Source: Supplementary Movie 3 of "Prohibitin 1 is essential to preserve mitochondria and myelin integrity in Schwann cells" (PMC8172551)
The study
The authors delete the gene for the mitochondrial protein prohibitin 1 (Phb1) in mouse Schwann cells, the cells that myelinate peripheral axons, and examine nerves, myelin and mitochondria.

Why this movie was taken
It is the second of two side-by-side examples comparing mitochondrial dynamics in isolated primary mouse Schwann cells. Left: control (Phb1 wt/wt; P0-Cre; PhAM). Right: Phb1-SCKO (Phb1 fl/fl; P0-Cre; PhAM). The PhAM reporter puts the photoconvertible protein Dendra2 in mitochondria: green is unconverted, red is photoconverted. A circular region of the same size in each cell, about a third of the way along one process, was exposed to a 405 nm laser to turn its mitochondria red; red is already present in the first frame. Live confocal imaging on laminin at 37 °C and 5% CO2, 40x objective, 3x zoom, for about 30 min; the printed clock runs from 0 to 28 min in the usable frames. No scale bar is shown.

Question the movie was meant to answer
What happens to the photoconverted mitochondria over about half an hour, and is it the same in control and Phb1-SCKO cells?

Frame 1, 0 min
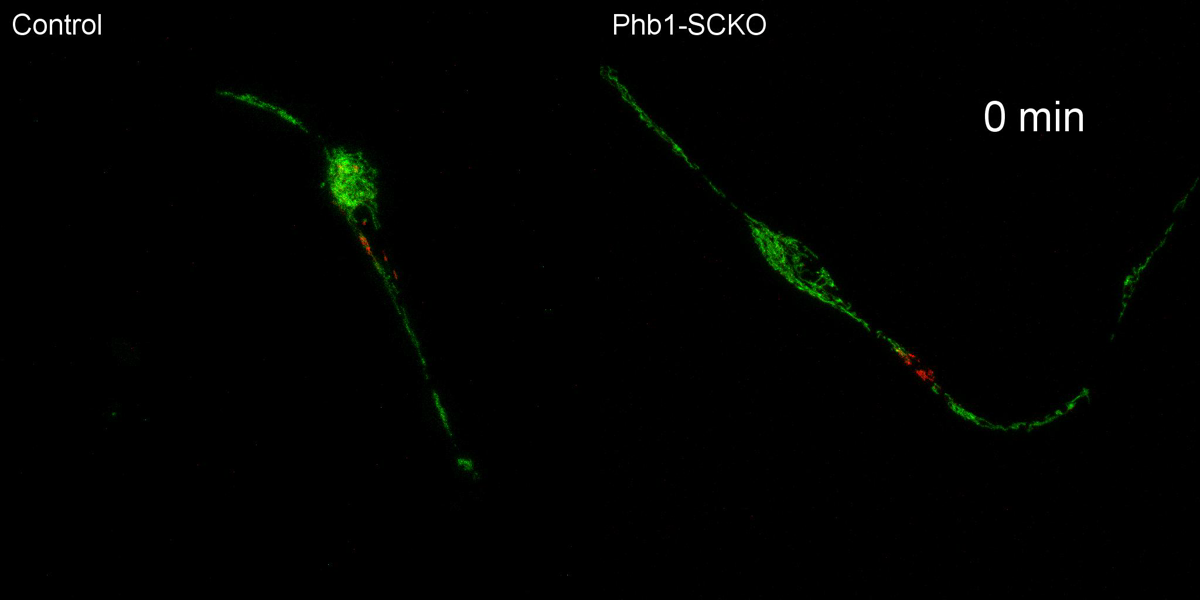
Each Schwann cell here is bipolar, with a mitochondria-rich cell body and long, thin processes that its mitochondria supply with ATP and metabolites. Mitochondria generally travel along microtubules on kinesin and dynein, and they divide and fuse; fusion mixes matrix contents. Prohibitin 1 assembles with prohibitin 2 into inner-membrane scaffolds that, in other cells, stabilise cristae and the long forms of the fusion protein OPA1, so prohibitin loss often fragments the network, as in cultured neurons lacking PHB2 (PMC3493444). Whether it also alters motility is what this pulse-label tests. Dendra2 sits in the matrix, so converted protein can leave the patch if its organelles move or pass into neighbours by fusion, where it would overlap unconverted protein.

At the start, both cells hold converted mitochondria mainly in one short stretch of a process. In the control these are a few short, elongated pieces close to the cell body, partly overlapping unconverted signal. A separate converted spot already sits between this patch and the body, and fainter ones lie within the body; they could be early arrivals, stray conversion or stacked organelles, but they are part of the baseline. The Phb1-SCKO cell has a compact converted cluster farther from its body, with unconverted mitochondria on either side. Its cell body still contains a threadlike network around a probable nuclear gap, so gross fragmentation is not obvious at this resolution. One frame cannot show movement.

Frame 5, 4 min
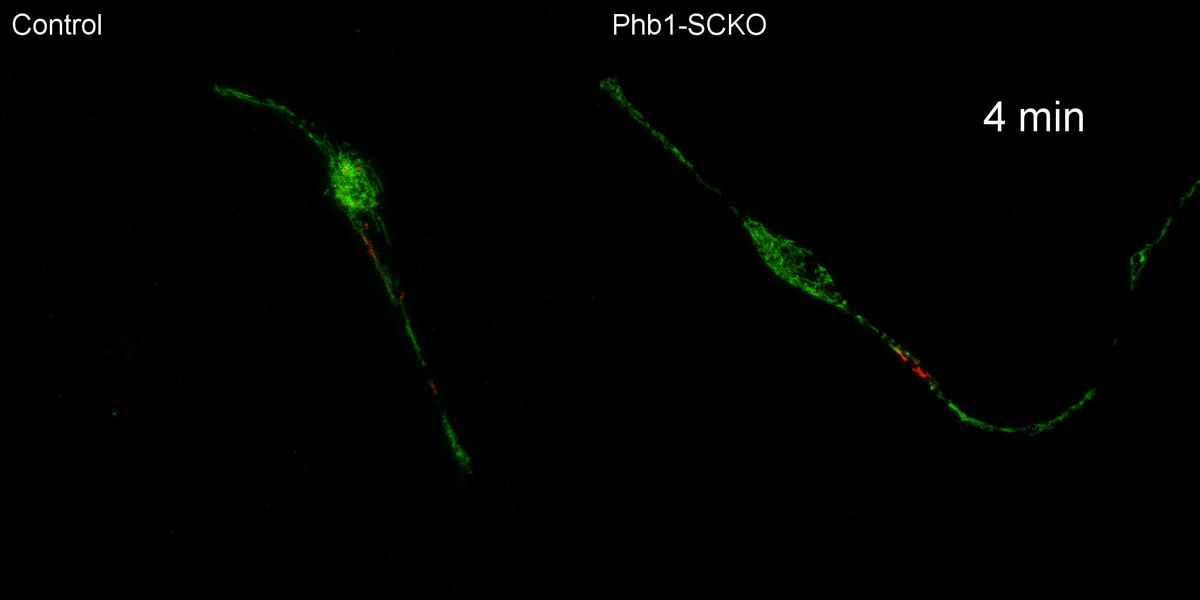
The control Schwann cell is already moving mitochondria out of the labelled patch, mostly away from the cell body. Two converted pieces beside the main cluster shift distally over the first two minutes. By 4 min a converted piece lies about two-thirds of the way to the process tip, where none was obvious at the start. It is probably one of that pair, though its path is not continuously resolved; such a fast run suggests microtubule-based transport, probably kinesin if plus ends face the tip. The main cluster draws out into a thinner, longer strand among unconverted mitochondria, through sliding, stretching or fusion that overlap alone cannot separate. Unconverted mitochondria also partly fill the gap in the opposite process, so the traffic is not confined to the illuminated region.

The Phb1-SCKO cluster reshapes slightly but stays put. Four minutes is too short to call that immobility. The control's cell-body spots also persist in place, arguing against their being fresh arrivals.

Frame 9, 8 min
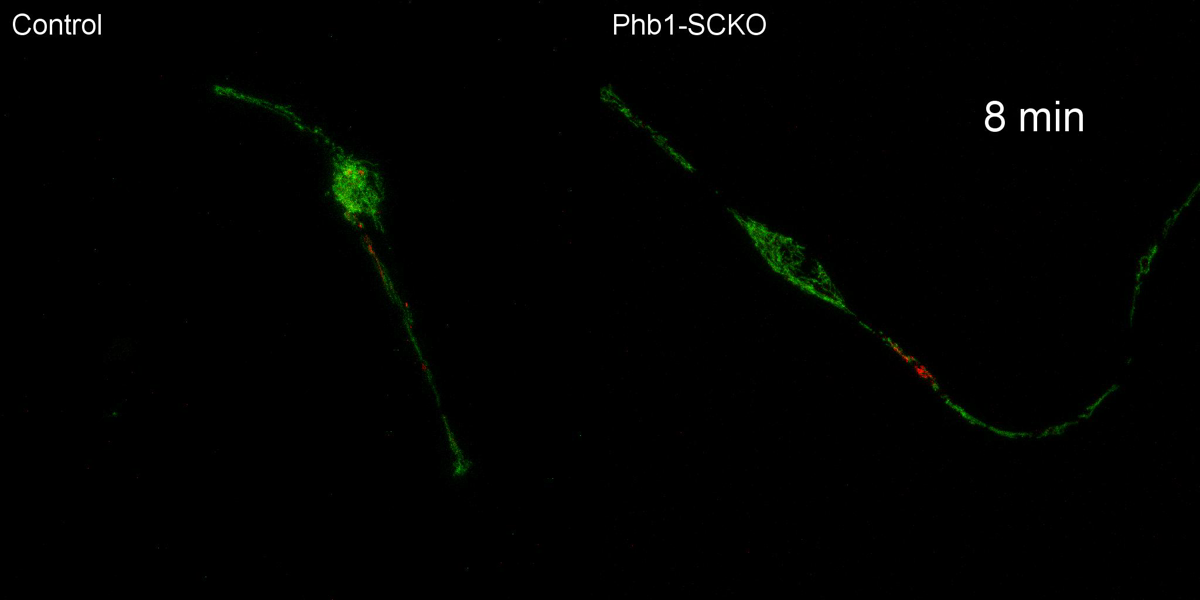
The control Schwann cell keeps sending converted mitochondria outward, toward the tip. The first runner covers about a tenth of the process length per minute from 3 to 5 min, a pace that suggests motor-driven transport. It meets the unconverted mitochondria near the tip at 5 min, and over the next two minutes its label overlaps theirs and thins out among them, as docking followed by fusion would produce; close alignment would look similar. A second converted piece comes out of the proximal process at 6 to 7 min and lies farther out at 8 min, so this is a new outward run, not the first one returning. No comparable run toward the cell body appears. The converted spot at the process base was there at the start and barely moves, while the body itself has crept toward it by roughly 15% of its own diameter. The parent strand stays thin and extended among unconverted mitochondria.

The Phb1-SCKO cell keeps its converted cluster in essentially the same stretch, loosening slightly on the body side among unconverted organelles. Yet its unconverted mitochondria do move: short pieces rearrange in the neck, the distal string extends outward, and a gap opens in the opposite process. Loss of Phb1 therefore has not abolished motility here. The retained label suggests weaker long-range export from this patch, though local crowding or anchoring could also hold it.

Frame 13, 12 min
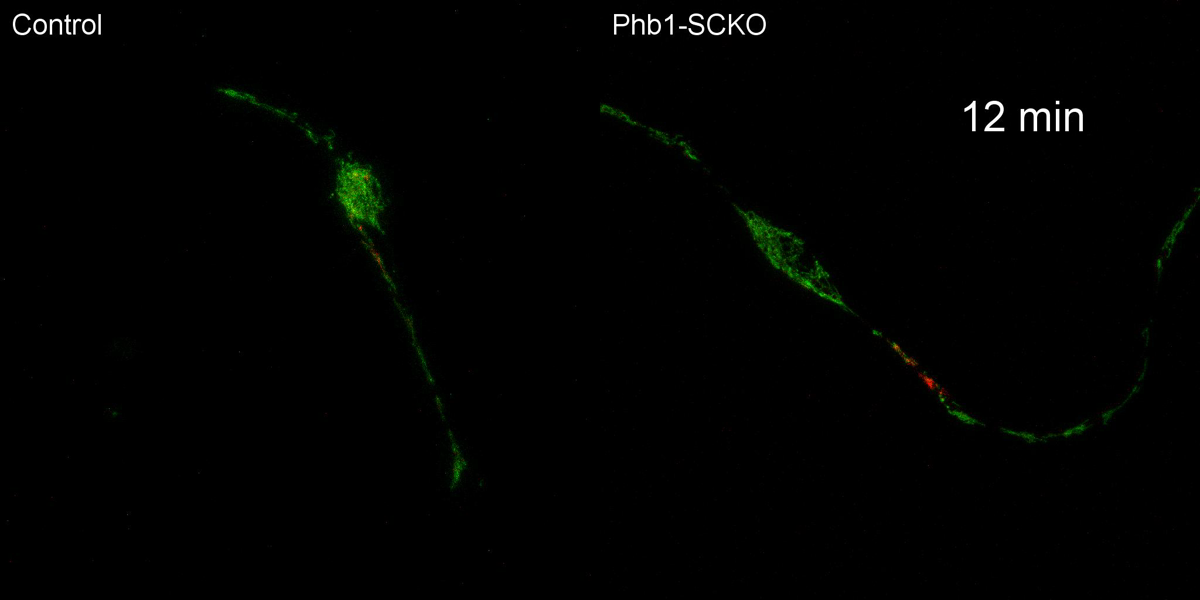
The control Schwann cell completes its second outward run. From 8 to 10 min that converted piece advances to about two-thirds of the process length, where its label blends into the end of an unconverted string and fades. A slower piece nearer the body lingers until 11 min, and none is distinct at 12 min. Fusion would thin the label this way, since converted Dendra2 would be diluted into unconverted matrix; bleaching or loss of focus could contribute. Delivered label has not simply gone: near the tip, the ratio of converted to unconverted signal is about half as high again as at the start, while in the opposite process it has risen by only about a tenth. The strand nearest the body dims, and the cell body keeps creeping toward it along the process.

The Phb1-SCKO cell now loosens its cluster. The brightest clump slides outward by nearly its own length between 8 and 12 min, while the body-side part stays and increasingly overlaps unconverted signal, so the label occupies a longer stretch. The organelles move, but locally, and no clear long-range run appears. Part of the shift may come from the process itself, which bends outward. Unconverted mitochondria spread into separated pieces along the distal process, which could reflect sliding apart as easily as fission. The cell-body network remains threadlike.

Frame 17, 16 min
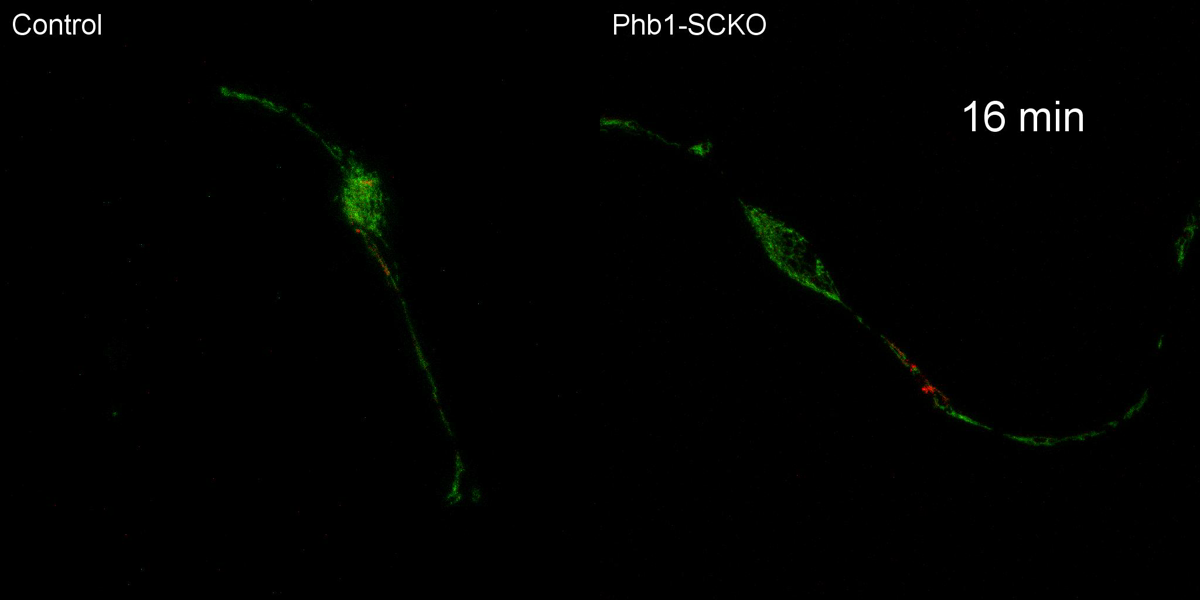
The control Schwann cell now changes its label slowly: the early long-range export has given way to small local shifts. The converted strand beside the cell body slides slightly outward, still interwoven with unconverted mitochondria. The cell body goes on advancing along the process toward it, carrying its own converted spots along, while the spot at the process base stays put; the far end of the opposite process does not shift, so this is nuclear-region movement rather than drift. Converted signal becomes clear again farther out at 14 to 15 min among unconverted mitochondria, probably the slower piece of 11 min, faint in between and now a little nearer the tip. Unconverted mitochondria at the tip spread into a fork, probably entering fine branches.

The Phb1-SCKO cell extends its label at both ends of the patch. A thin converted strand reaches a little toward the body beside unconverted organelles, and by 15 to 16 min another thin strand leaves the clump outward, alongside an unconverted one. The clump itself hardly moves. This suggests limited redistribution and mixing, not immobility. Its unconverted mitochondria gather into a compact clump in the opposite process and thin out along the far distal process, which keeps bending outward.

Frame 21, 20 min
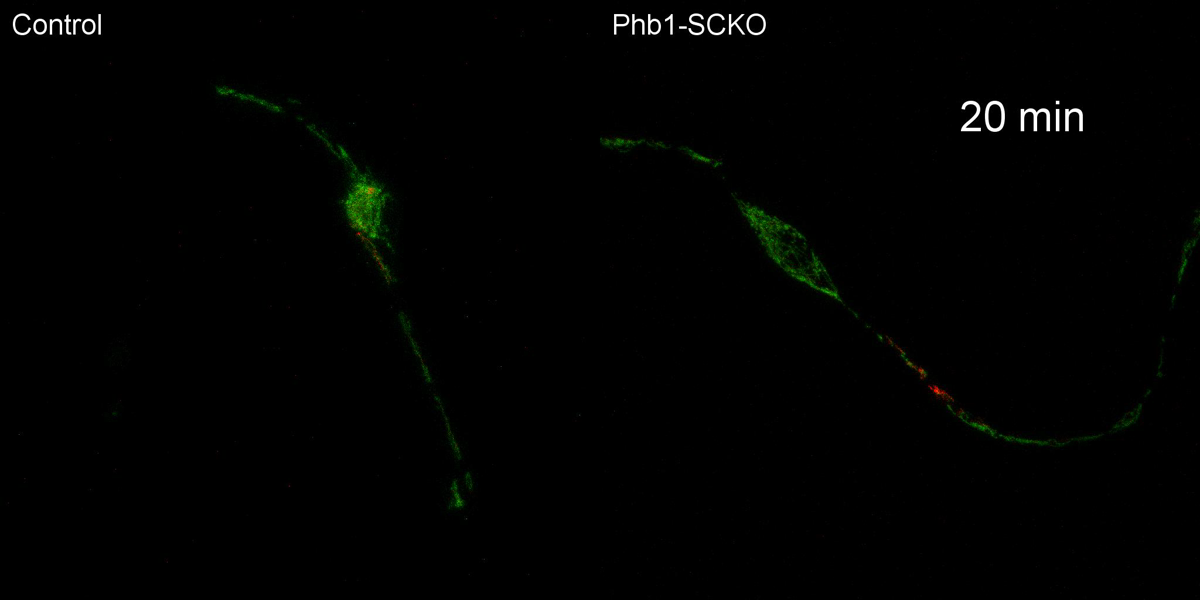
Both Schwann cells keep moving unconverted mitochondria while most of the visible converted label stays near where it lay at 16 min. In the control, the converted strand holds its place, still interwoven with unconverted organelles, and the advancing cell body closes on it, having now moved about half its own diameter since the start. Just beyond the strand the unconverted string parts and leaves a gap, another opens in the opposite process, and the forked mitochondria at the tip draw closer together. No new long-range export of label is clear, so dispersal looks mostly early.

The Phb1-SCKO cell now lets small pieces of label go outward. By 19 to 20 min short converted pieces have separated from the clump's outer end and lie along the unconverted string, up to about two clump lengths ahead, while the clump follows by roughly a third of its length. The body-side strand becomes beaded and intermingled with unconverted pieces, through sliding, fission or partial fusion. Elsewhere, the clump in the opposite process unpacks into a string reaching toward the body, and unconverted pieces partly fill the sparse far distal process. Transport therefore still works without Phb1; probably local tethering or crowding, or reduced mixing, keeps most of this label together.

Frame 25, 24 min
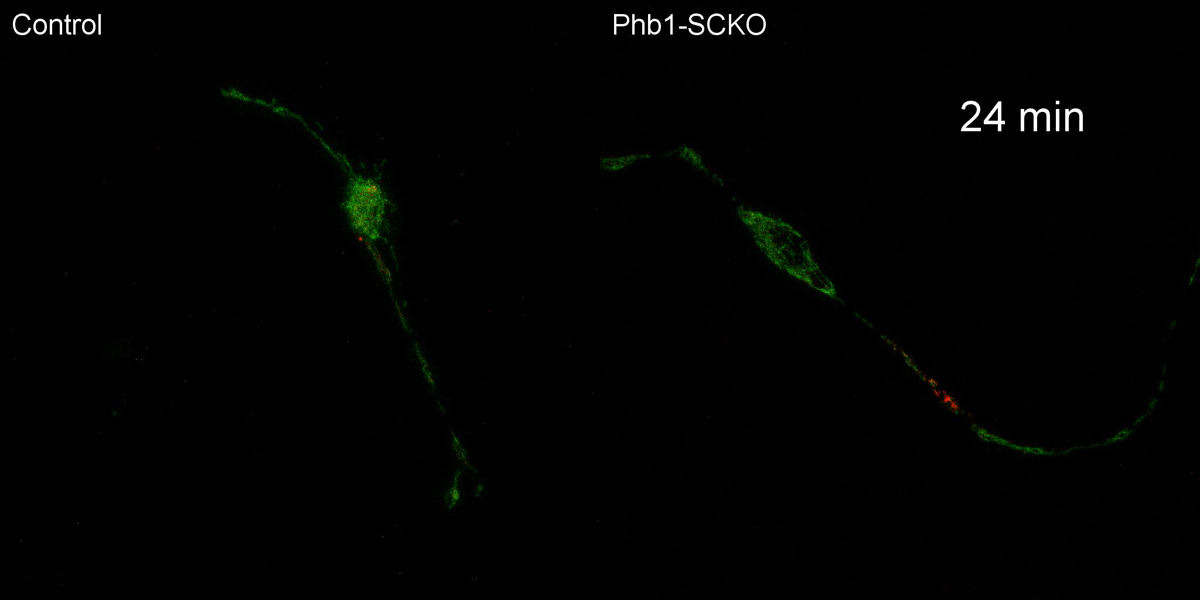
The Phb1-SCKO cell now mixes the body-side part of its label more closely with unconverted mitochondria. The beaded strand loses its distinct converted stretches, and by 23 to 24 min both Dendra2 forms overlap in several short pieces. Matrix exchange by fusion would produce this, so some fusion may persist without Phb1, but organelles lying side by side below resolution would look the same. The brightest clump stays compact yet slides outward by about half its length, its fastest shift since 12 min, and the small converted pieces ahead of it still lie along the unconverted string at 21 to 23 min. A gap opens between clump and string by 24 min. The adjacent unconverted organelles shift the same way, so the process contents may be moving together. Elsewhere, unconverted mitochondria regroup at a bend in the opposite process and become sparser in the far distal process.

The control cell largely reconnects its unconverted strings across both gaps seen at 20 min, and its tip mitochondria fork again. A converted piece shows again about halfway along the process at 21 min and is a little farther out by 24 min, overlapping unconverted mitochondria, so exported label persists well beyond the patch. The parent strand is fainter and still interwoven; the spot at the process base persists. The cell body has stopped advancing.

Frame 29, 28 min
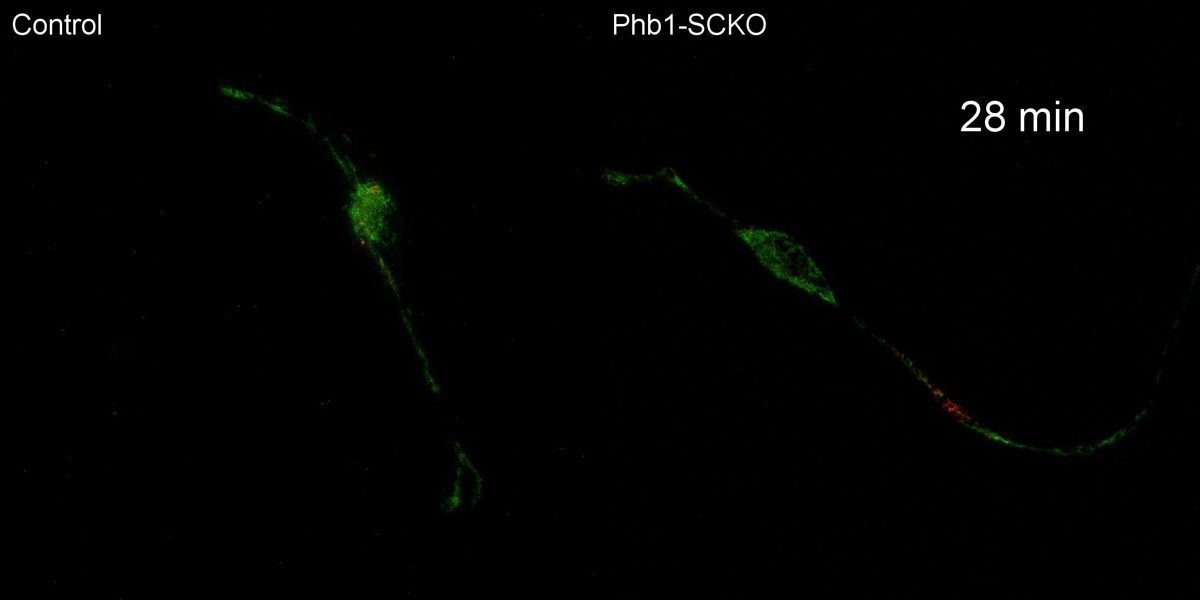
Neither Schwann cell starts a new long-range export of converted mitochondria in the last four minutes, although unconverted ones keep moving in both. In the control, the string in the labelled process pulls away from the tip group, opening a gap from about 25 min, while the tip mitochondria lengthen along both fork branches. The dim converted strand and the spot at the process base persist. Near the tip, the ratio of converted to unconverted signal is now about twice its starting value, against a rise of about a third in the opposite process, so exported label was delivered and kept there. The cell body shows no such excess.

The Phb1-SCKO cell keeps its brightest clump together, slightly loosened, with the body-side label still interwoven with unconverted pieces. Small converted pieces and unconverted mitochondria narrow the gap beyond the clump, and threads in the cell-body neck rearrange within a minute or two, so the organelles remain mobile.

Over the half hour, the control exported label early and toward the tip, in runs of about a tenth of the process per minute. The Phb1-SCKO clump crept outward by about two of its starting lengths, some twenty times slower, and shed only short-range pieces. This fits reduced dispersal without Phb1, perhaps through weaker transport or more anchoring. However, this is one cell of each genotype, with unequal starting label, and overlap alone cannot measure fusion.

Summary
Schwann cells supply long, thin processes with mitochondria that travel along microtubules, divide and fuse. Photoconverted Dendra2 marks the matrix of one patch, so its spread reports organelle movement plus any mixing by fusion.

The control cell exported label early and toward the tip. One converted piece reached the tip mitochondria by 5 min at about a tenth of the process length per minute and blended with them by 7 min; a second ran out from 6 to 10 min and faded into an unconverted string. Dilution by fusion, bleaching or focus could explain the fading, but the converted-to-unconverted ratio near the tip doubled by 28 min, more than in the opposite process or body. No run toward the body was clear; the cell body itself advanced about 0.6 of its diameter toward the patch, mostly by 20 min.

The Phb1-SCKO cell kept a compact clump that crept outward by about two of its starting lengths. Its body-side part became a beaded strand (16 to 20 min) that overlapped unconverted mitochondria by 24 min, and small pieces moved a short way ahead at 19 to 23 min. Unconverted mitochondria kept rearranging in both cells, so transport continues without Phb1.

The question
In the control cell, converted mitochondria left the patch within minutes toward the tip, and the remaining label thinned and dimmed. In the Phb1-SCKO cell they spread slowly and locally and stayed concentrated, so the two cells behaved differently. The 4 to 10 min frames show the control's two runs against the mutant's retained cluster; 16, 20 and 28 min show the mutant's limited spread and persistent clump.

The movie answers only partly. It supports reduced dispersal in this mutant cell, and the companion pair (Movie 2) looks similar, but not immobility or a proven fusion defect. There is one cell per genotype here, the starting label and its distance from the body differ, the control body moves, and fading and overlap have other explanations.

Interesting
First, the Phb1-SCKO cell body keeps a threadlike network throughout, although prohibitin loss fragments mitochondria in other cells, including cultured neurons lacking PHB2, where they also leave the neurites (PMC3493444). Residual protein or a mild early defect could explain this. I am moderately sure of the appearance, less of its meaning. Test it with PHB1 staining, OPA1 blots and super-resolution imaging of the same cells.

Second, the mutant retains its converted clump while unconverted mitochondria elsewhere regroup, as when the opposite process unpacks its clump between 16 and 20 min. The clump's slow creep, shared with its neighbours, may be movement of the process contents rather than motor runs. Local anchoring or crowding may matter more than a general motor failure; the contrast is clear, the cause speculative. Convert several sites per cell, track microtubules and lysosomes, and perturb candidate tethers such as syntaphilin.

Third, control tip mitochondria repeatedly fork and regroup (forks at 14 to 15, 23 to 24 and 26 to 28 min), probably following fine, remodelling branches that need local ATP. I am fairly sure of the forking, unsure of the branches. Test with a membrane marker, labelled microtubules and an ATP sensor.

